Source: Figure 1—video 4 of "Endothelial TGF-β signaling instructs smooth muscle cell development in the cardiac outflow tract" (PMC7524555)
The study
The authors made zebrafish lacking the TGF-β type I receptor Alk5 (double mutants for alk5a and alk5b) and examine how the cardiac outflow tract (OFT), which connects the ventricle to the great arteries, forms and works without it.

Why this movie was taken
It is part of the basic description of the mutant heart. One live alk5-/- larva at 96 hours post-fertilization (hpf), carrying Tg(kdrl:EGFP), which labels endothelial cells (shown in white/grey); other tissues are unlabelled. Single panel, confocal movie of the beating heart; no wild-type panel. Labels: OFT; V beside the heart is the ventricle; the compass gives dorsal (up), ventral (down), posterior (left), anterior (right). A yellow arrow marks a site on the OFT the authors want viewed. Scale bar 20 µm. The methods state 100 frames/s over about 3–4 heartbeats for beating-heart videos; no clock is printed, and this file has many repeated frames, so its playback speed is uncertain.

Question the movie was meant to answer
What does the endothelial lining of the mutant OFT look like, and how does it behave over the heartbeat, particularly at the arrow?

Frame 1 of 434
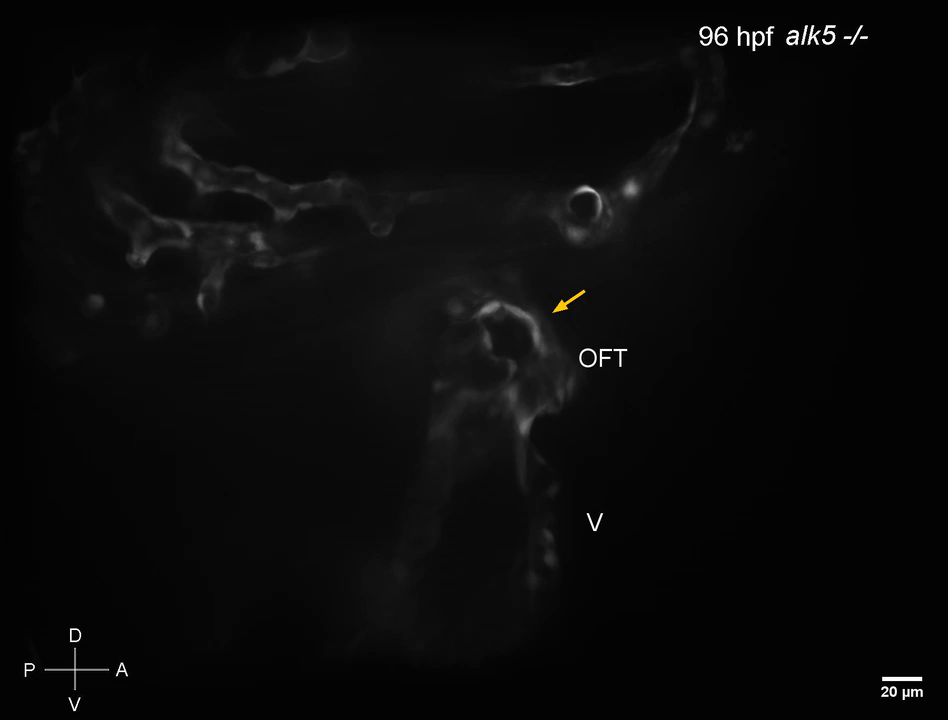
The ventricle ejects blood dorsally through the outflow tract (OFT) into the ventral aorta and the arch arteries. From other work, the fish OFT becomes an elastin- and smooth-muscle-rich chamber that expands as the ventricle ejects and recoils afterwards, smoothing pressure for the gills (PMC4735684). Smooth-muscle transcript marks it by 78 hpf (PMC3940907), and wild-type larvae have two valve leaflets with sinuses at its base by about 86 hpf (PMC11998914). Alk5 transduces TGF-β signals, which in other vessels help endothelium and mural cells build a stable wall. The movie tests how the lining copes with pulsatile load without this receptor.

kdrl:EGFP shows only endothelium and endocardium, so muscle and matrix are unseen. The ventricle is probably contracted: its endocardium encloses a chamber about 50 µm wide, and the anterior lining is slack, beaded and partly doubled. The OFT endothelium is not one simple tube. A bright dorsal arc, facing the arrow, joins a thin posterior limb with a hooked end, enclosing a lumen about 20 µm across. Anterior and ventral to it, a fainter wall bulges outward, overhangs a bright corner at the junction with the ventricle, and continues dorsally as a faint contour outside the arc. A faint band crosses the base, possibly closing valve tissue. The ring may therefore be only part of a wider OFT. Without a wild type, neither size nor shape can yet be called abnormal.

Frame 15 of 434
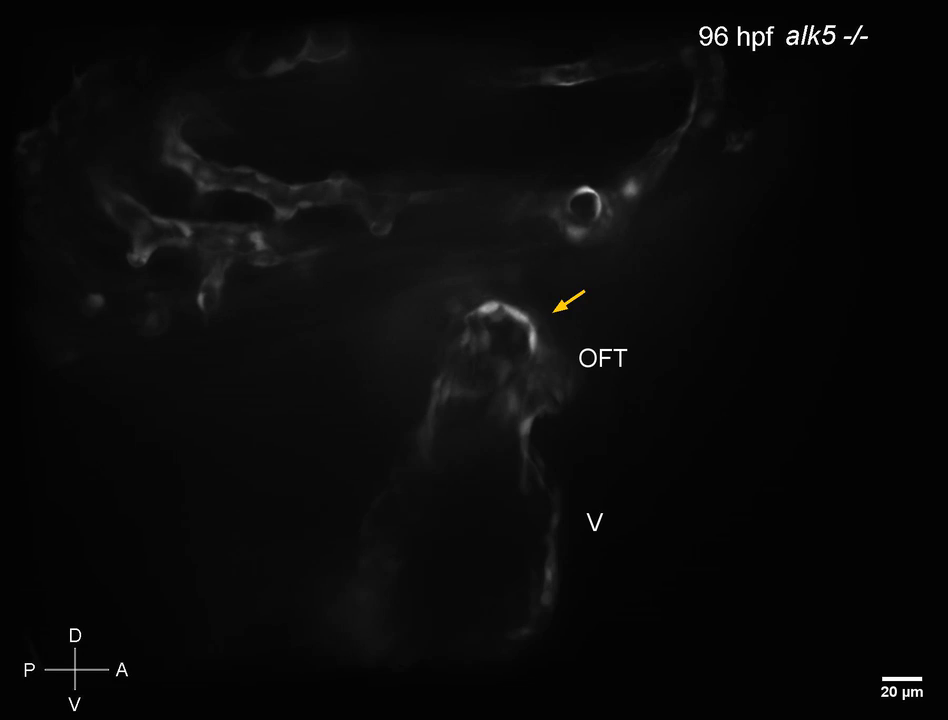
The ventricle has filled. Its endocardium has spread outward, mainly on the posterior side, widening the chamber from about 50 to 90 µm, and the beaded, doubled anterior lining has stretched into one smooth line, as expected when muscle relaxes and blood enters.

The OFT has changed mostly in its inner partitions. The arc facing the arrow draws in about 2 µm and becomes brighter and more compact, as expected if its cells bunch when pressure falls. The thin posterior limb dims into short, overlapping pieces and its hooked end blurs, so the ring is less closed on its ventral side. Endothelium folding, or a different plane brought in by the beating heart, could explain these pieces, so they do not demonstrate a gap. The band across the base is weaker but still present.

The anterior bulge remains, dimmer and only slightly smaller, with its scalloped floor joining the bright corner at the junction. Its presence beside a full ventricle means that it is not simply a sign of ejection. The arc at the arrow stays continuous, and the head vessels barely move.

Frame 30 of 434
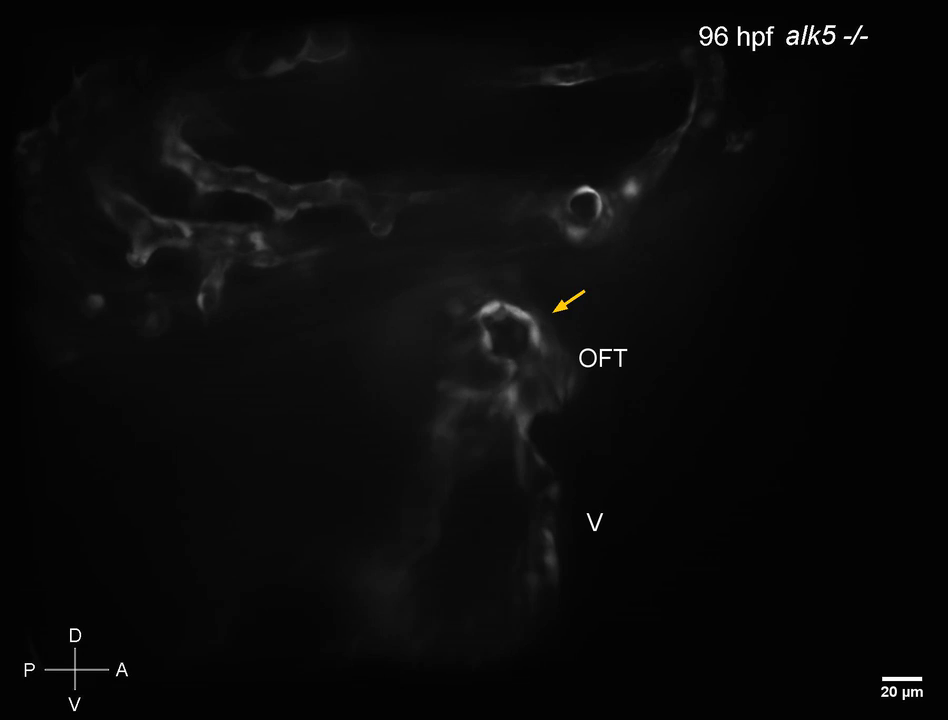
The ventricle has contracted, and the OFT is probably closing down at the end of ejection or the start of relaxation. The posterior endocardium has moved inward, narrowing the chamber from about 90 to 55 µm, and the anterior lining is beaded and doubled again, as expected when shortening muscle slackens the endocardium. The chamber has now been narrow, wide and narrow in three views, so successive views probably fall in roughly opposite halves of a beat.

The OFT's posterior limb has sharpened and its hooked end meets the anterior wall, so the dorsal OFT appears as an almost closed ring with a lumen about 20 µm across. Ventrally the hook converges on a bright stem, and a band now runs clearly from it across the base. This may be valve tissue closing, although no leaflet can be identified. A closed base beside a narrow ventricle could also mean contraction before ejection, but the anterior bulge is still broad, as expected of a wall that has just been loaded; motion through the focal plane could contribute.

The coherent posterior limb makes a lasting gap there unlikely. The lining at the arrow remains continuous, with the fainter outer contour running outside it.

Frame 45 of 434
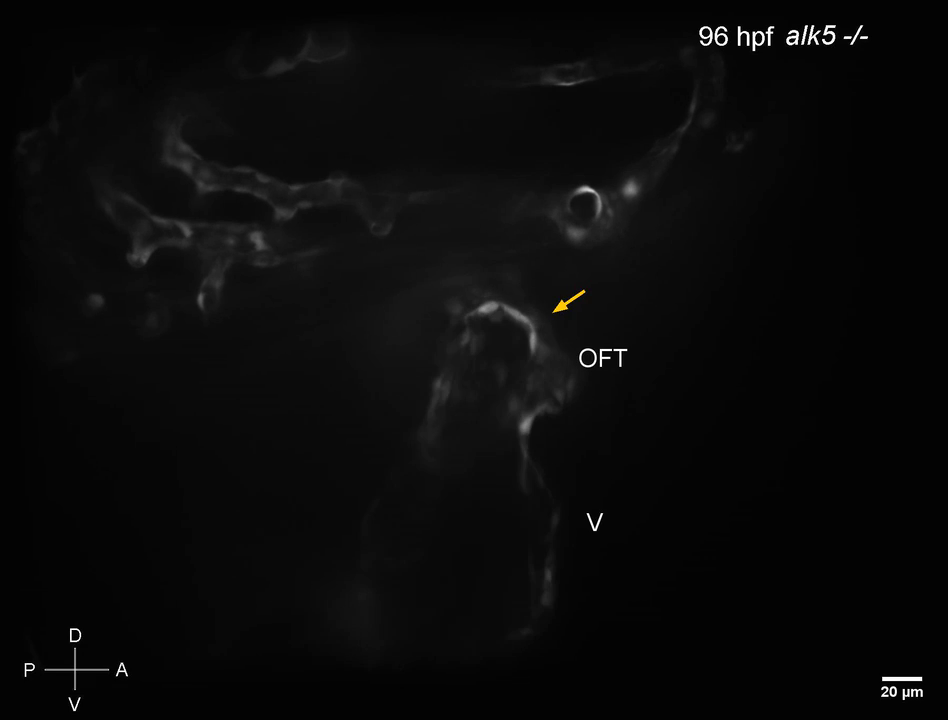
The ventricle is full again, and the base of the OFT has opened, so this is probably the very start of ejection. The posterior endocardium has swung outward until the chamber is about 90 µm wide, and the anterior lining is pulled straighter and thinner, resembling its stretched state in frame 15.

The near-closed OFT ring has opened on its ventral side. The endothelium now forms a broad dorsal arch, about 30 µm across, and the band, hook and stem at the base have faded to a few faint cells. In a 78 hpf mutant from the same study, the OFT neck opens just as ejection begins, while the ventricular lining is still stretched, which fits this combination. Heart motion could instead have carried the base out of the plane, and neither leaflets nor blood flow can be seen.

The anterior bulge is about as large as in frame 30, but its scalloped floor and the corner where it meets the ventricle are brighter. At the arrow, the endothelium is smooth, continuous and almost stationary, so the visible rearrangement lies at the posterior wall and base.

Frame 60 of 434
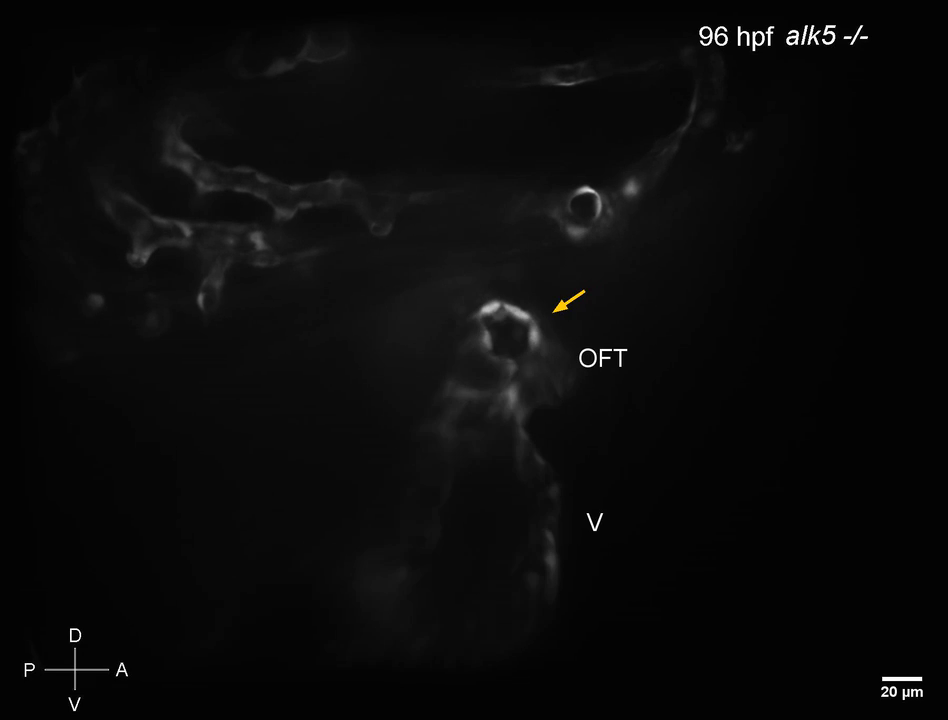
The ventricle has contracted, and the OFT base has closed, probably as ejection gives way to relaxation. The posterior endocardium has swung inward, narrowing the chamber by about 40%, and the anterior lining has slackened and is beaded again.

The OFT endothelium is back to the compact ring of frame 30, with a lumen about 20 µm across. The ventral opening of frame 45 was therefore reversible, from deformation or a plane shift rather than a tear. The posterior limb stands about 7 µm closer to the arc than the wall did in frame 45, and the lining at the arrow has held position, continuous and slightly brighter, as expected if unstretched cells bunch up.

Below the ring, the bright stem has re-formed and a strong band crosses the base, possibly closed valve tissue; no leaflet is resolved. The anterior bulge has dimmed, and its floor has drawn back about 5 µm.

A closed ring and base have now twice accompanied a narrow ventricle. Recoil after ejection, before the ventricle refills, explains this best, because the bulge is also subsiding. Contraction before the valve opens, or the base moving through the plane, remains possible.

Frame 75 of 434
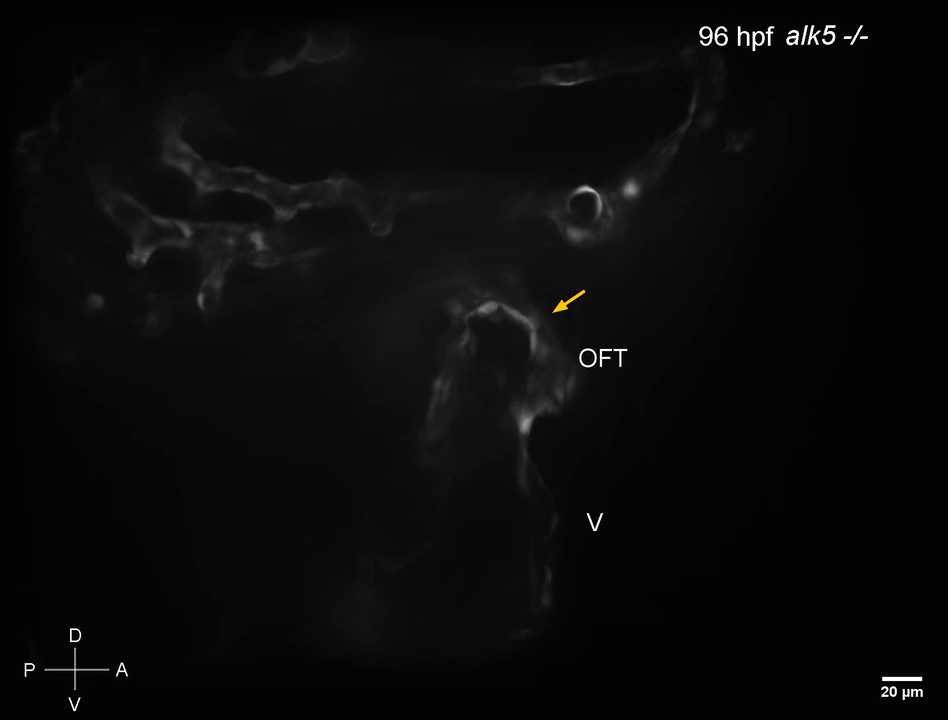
The ventricle is ejecting, and the OFT is open to it. Near the base the posterior endocardium is folded deeply inward, while the more ventral part of the chamber is still broad, so this looks like contraction under way rather than finished. The anterior lining is drawn thin.

The OFT ring has opened into a long arch about 30 µm across. The hooked limb, the bright stem and the band across the base have almost disappeared, leaving continuous dark lumen between ventricle and OFT, as expected if valve tissue has opened. The corner where the anterior OFT wall meets the ventricle is now the brightest point at the junction, but it lies within a few micrometres of its earlier position, so the tube has not clearly lengthened. Motion through the focal plane could still contribute.

At the arrow, the lining becomes thinner and dimmer but stays continuous, consistent with stretch of the previously bunched cells. The anterior bulge, already present in dimmer form, brightens and its floor extends about 5 µm farther; a faint contour links it dorsally around the outside of the arc. It is therefore probably the outer wall of a wide OFT, although whether it encloses a separate pocket cannot be resolved here.

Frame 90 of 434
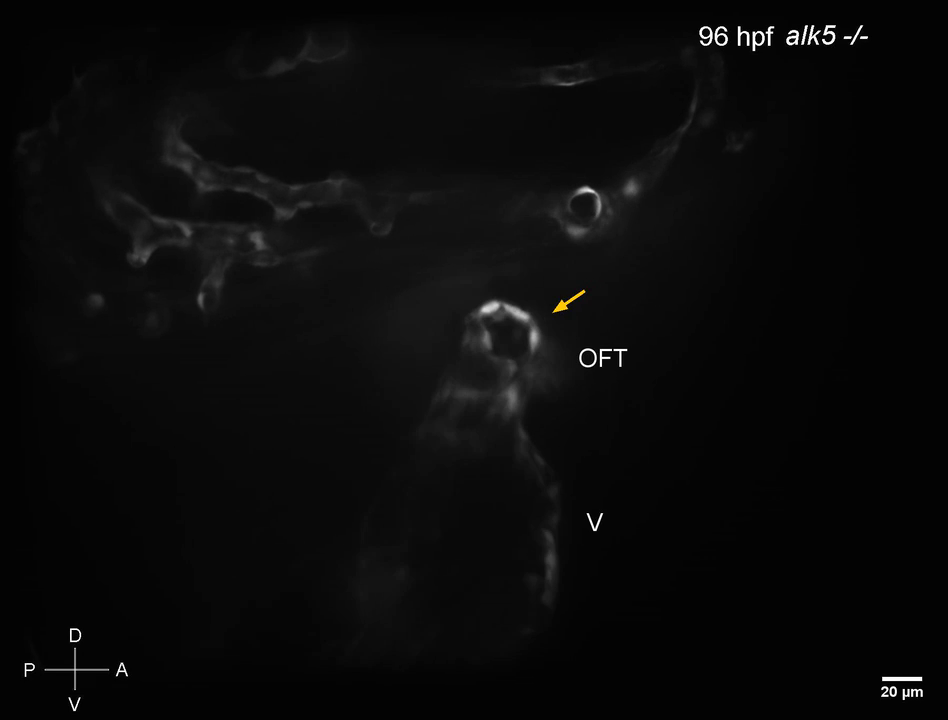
The ventricle has largely refilled, and the unloaded OFT has recoiled. The faint posterior ventricular endocardium now lies far outward, making the chamber about 90 µm wide, although beading of the anterior lining suggests that it is not yet fully stretched.

The OFT endothelium closes from the long arch back to an almost complete ring with a lumen about 20 µm across. The posterior limb, its hook and the bright stem return to where they were in frame 60, and the band again crosses the base, probably as closed valve tissue, though no leaflets are resolved. A small OFT above a closed base and a filling ventricle fits elastic recoil after ejection and strengthens the reading of frame 75 as ejection.

The anterior bulge has collapsed to a haze and its floor has gone, along with the bright corner beneath it; the ventricular lining now slopes straight up to the stem. That wall therefore either draws inward when unloaded or leaves the focal plane, and is not a fixed pocket. At the arrow, the endothelium is again thick, bright and continuous, as expected if cells bunch when unloaded.

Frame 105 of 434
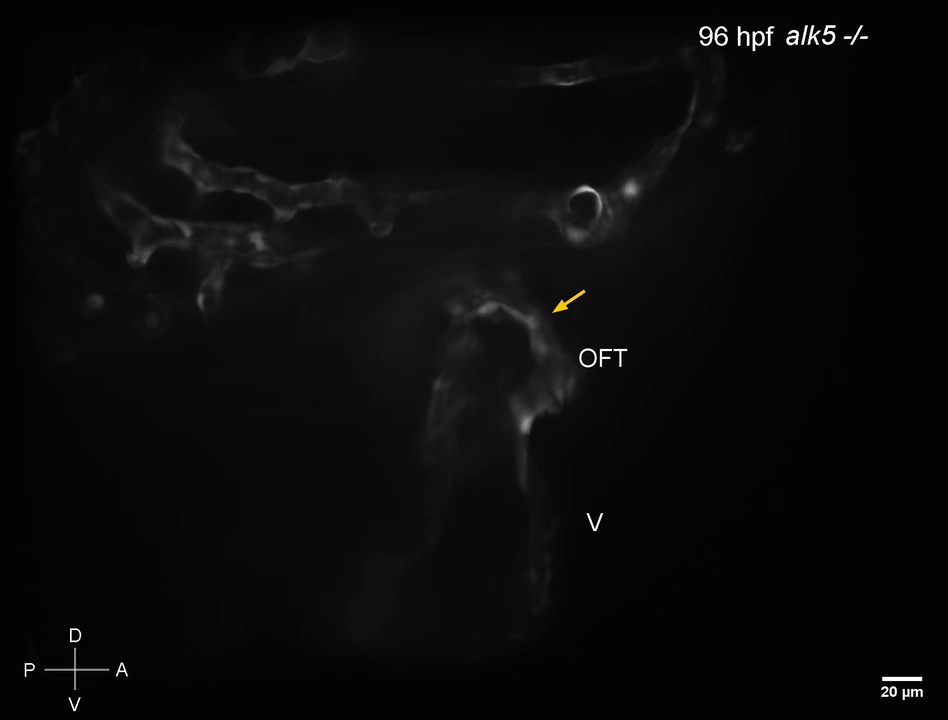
The ventricle has ejected much of its blood, and the OFT is swollen with what it received. The posterior endocardium has moved far inward, roughly halving the chamber's width from 90 to 45 µm, while the closed ring of OFT endothelium opens into an arch over 30 µm across. The hook, stem and most of the band are gone, so the base is again open between ventricle and OFT. This inverse pairing strongly supports frame 75 as ejection and frame 90 as recoil.

The anterior bulge has returned to the extent it had in frame 75, reaching some 15–20 µm beyond the recoiled ring, and the bright corner reappears beneath its scalloped floor. The dorsal arc stays fixed. The return of the bulge in both open-base views suggests that pressure distends this wall, but the sudden reappearance of the corner shows that motion into the focal plane contributes. Whether the bulge is obliquely cut lining or a side pouch remains unresolved, and without a wild type the swelling cannot be called excessive.

At the arrow, the endothelium is thinner, much dimmer and slightly stepped outward between two segments, consistent with stretch plus some movement out of focus; no definite break is visible.

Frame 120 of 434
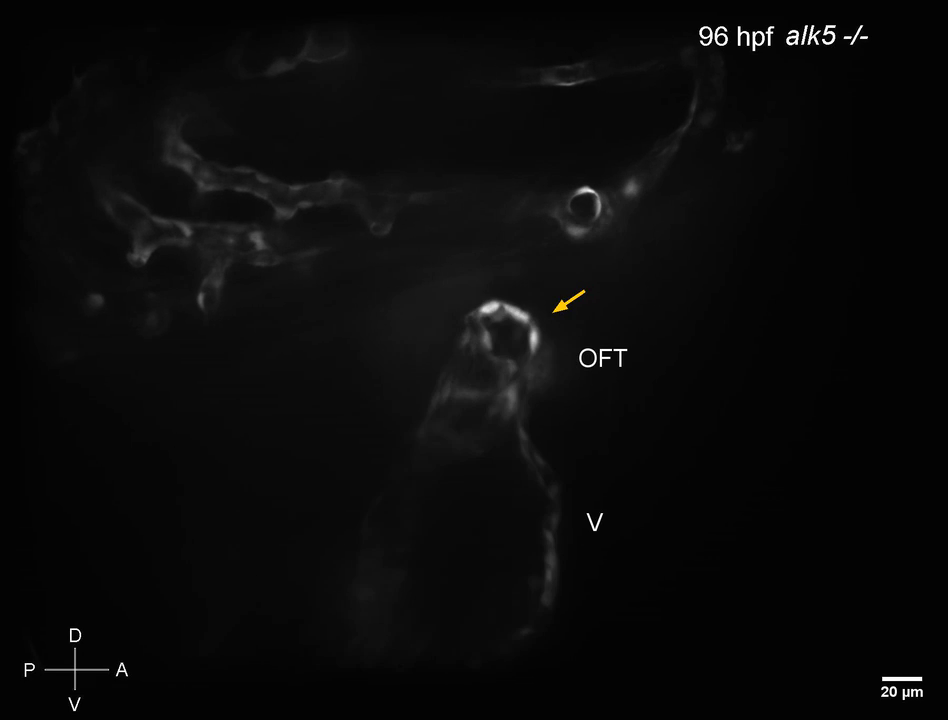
The ventricle has refilled, and the OFT has recoiled after ejection. The endocardium moves outward on both sides, roughly doubling the chamber's width from 45 to 90 µm, while the OFT endothelium closes to a ring with a lumen of about 20 µm. The mutant wall therefore still springs back between beats.

The anterior bulge collapses to a faint haze, and its floor and the bright corner below it disappear, as in frame 90. This wall either empties reversibly or moves out of the plane as the ventricle fills. At the arrow, the lining resolves into thick segments joined by thinner, dimmer stretches, and its brightest point is about three times as bright as in frame 105. These segments are probably cell bodies bunched by unloading, and the dim joints need not be gaps.

A band and bright stem again span the base between ring and ventricle, as in frames 30, 60 and 90. Their presence whenever the ring is closed, and their loss in the open-base frames 45, 75 and 105, favours valve tissue that opens with ejection and shuts afterwards, although leaflets and flow are unseen.

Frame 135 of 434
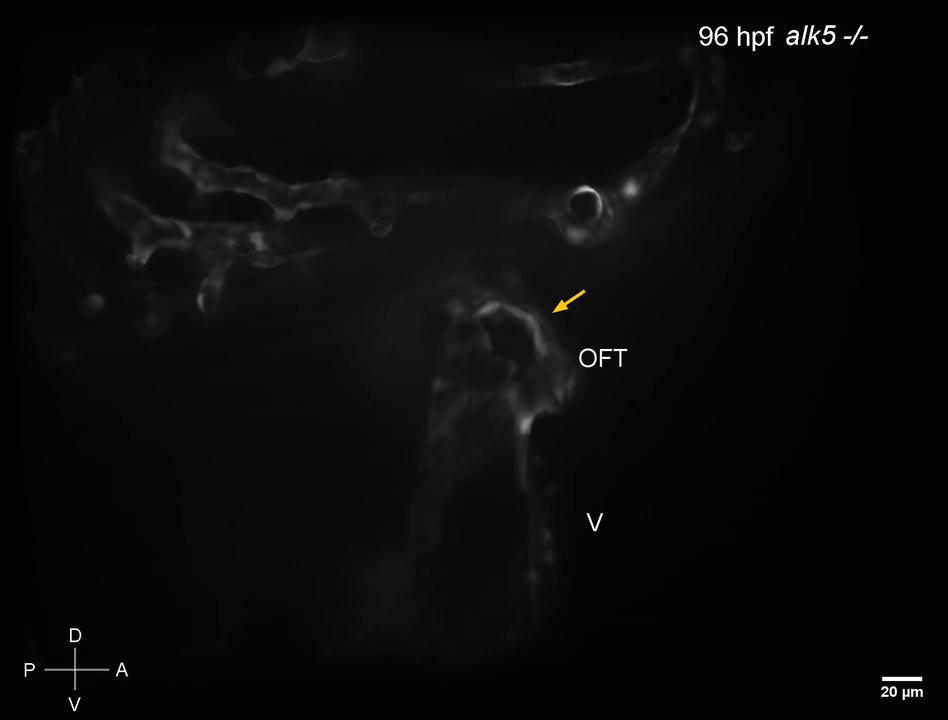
The ventricle is strongly contracted, and the OFT is probably in the later part of ejection. The posterior endocardium has moved inward, roughly halving the mid-chamber to about 45–50 µm, and the anterior lining is split into a thin inner line and outer beads.

The OFT shows an intermediate state. The anterior bulge is again fully extended above the bright corner at the junction, reaching nearly 20 µm beyond the recoiled ring, yet the posterior limb and its hook are visible and the ring is open only between the hook and the end of the arc. The bulge has a brighter outer margin around a dimmer centre, which favours a distended side of the OFT base over a simple oblique sheet. Dark lumen extends toward it past the end of the arc, but this section cannot prove they connect.

Posteriorly, a fainter endothelial contour lies outside the ring, so the ring may be a fold or one section of a wider tube. At the arrow, the endothelium thins and dims without a definite break; the faint contour outside it continues into the bulge. The band across the base is faint but present, unlike in frame 105. With the ventricle already narrow, it is more likely valve tissue starting to close than just opening, but leaflets remain unresolved.

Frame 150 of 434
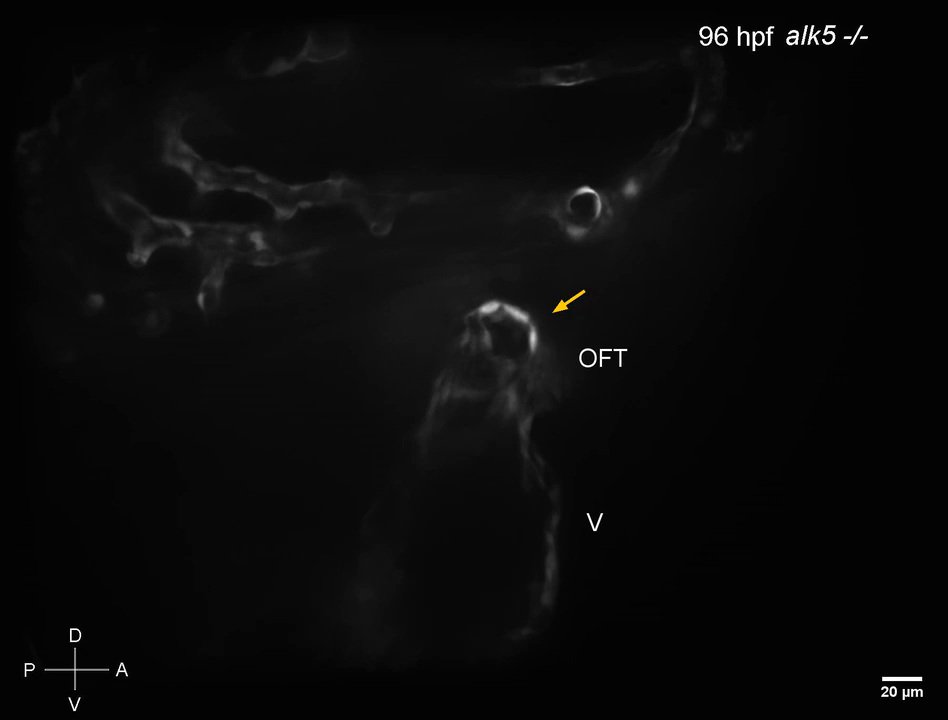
The ventricle has refilled and the OFT has recoiled. The endocardium has spread outward on both sides, nearly doubling the mid-chamber width to about 90 µm, and the anterior lining is stretched into a nearly continuous line, so filling is probably well advanced.

The anterior bulge has dimmed and drawn in about 5 µm but has not vanished: its floor and the corner at the junction are still faintly visible, unlike in frame 120. A bulge that shows beside a full ventricle and a closed base cannot be explained by ejection pressure alone; movement of the OFT base into the focal plane as the ventricle swells is a likely contributor.

Posteriorly, the fainter outer contour of frame 135 has drawn in against the ring as a small pleat. This favours slack endothelium folding as the tube empties, although a plane shift remains possible. The band at the base has sharpened and lies well below the ring, with a dark space between them. The ring may therefore be only the dorsal part of the OFT section, and the band probably valve or junctional tissue; its leaflets and any sealing remain unresolved.

At the arrow, the lining again forms thick, bright segments joined by dim stretches, much as in frame 120. Probably the same cells bunch each time the load falls, with no evident gap between them.

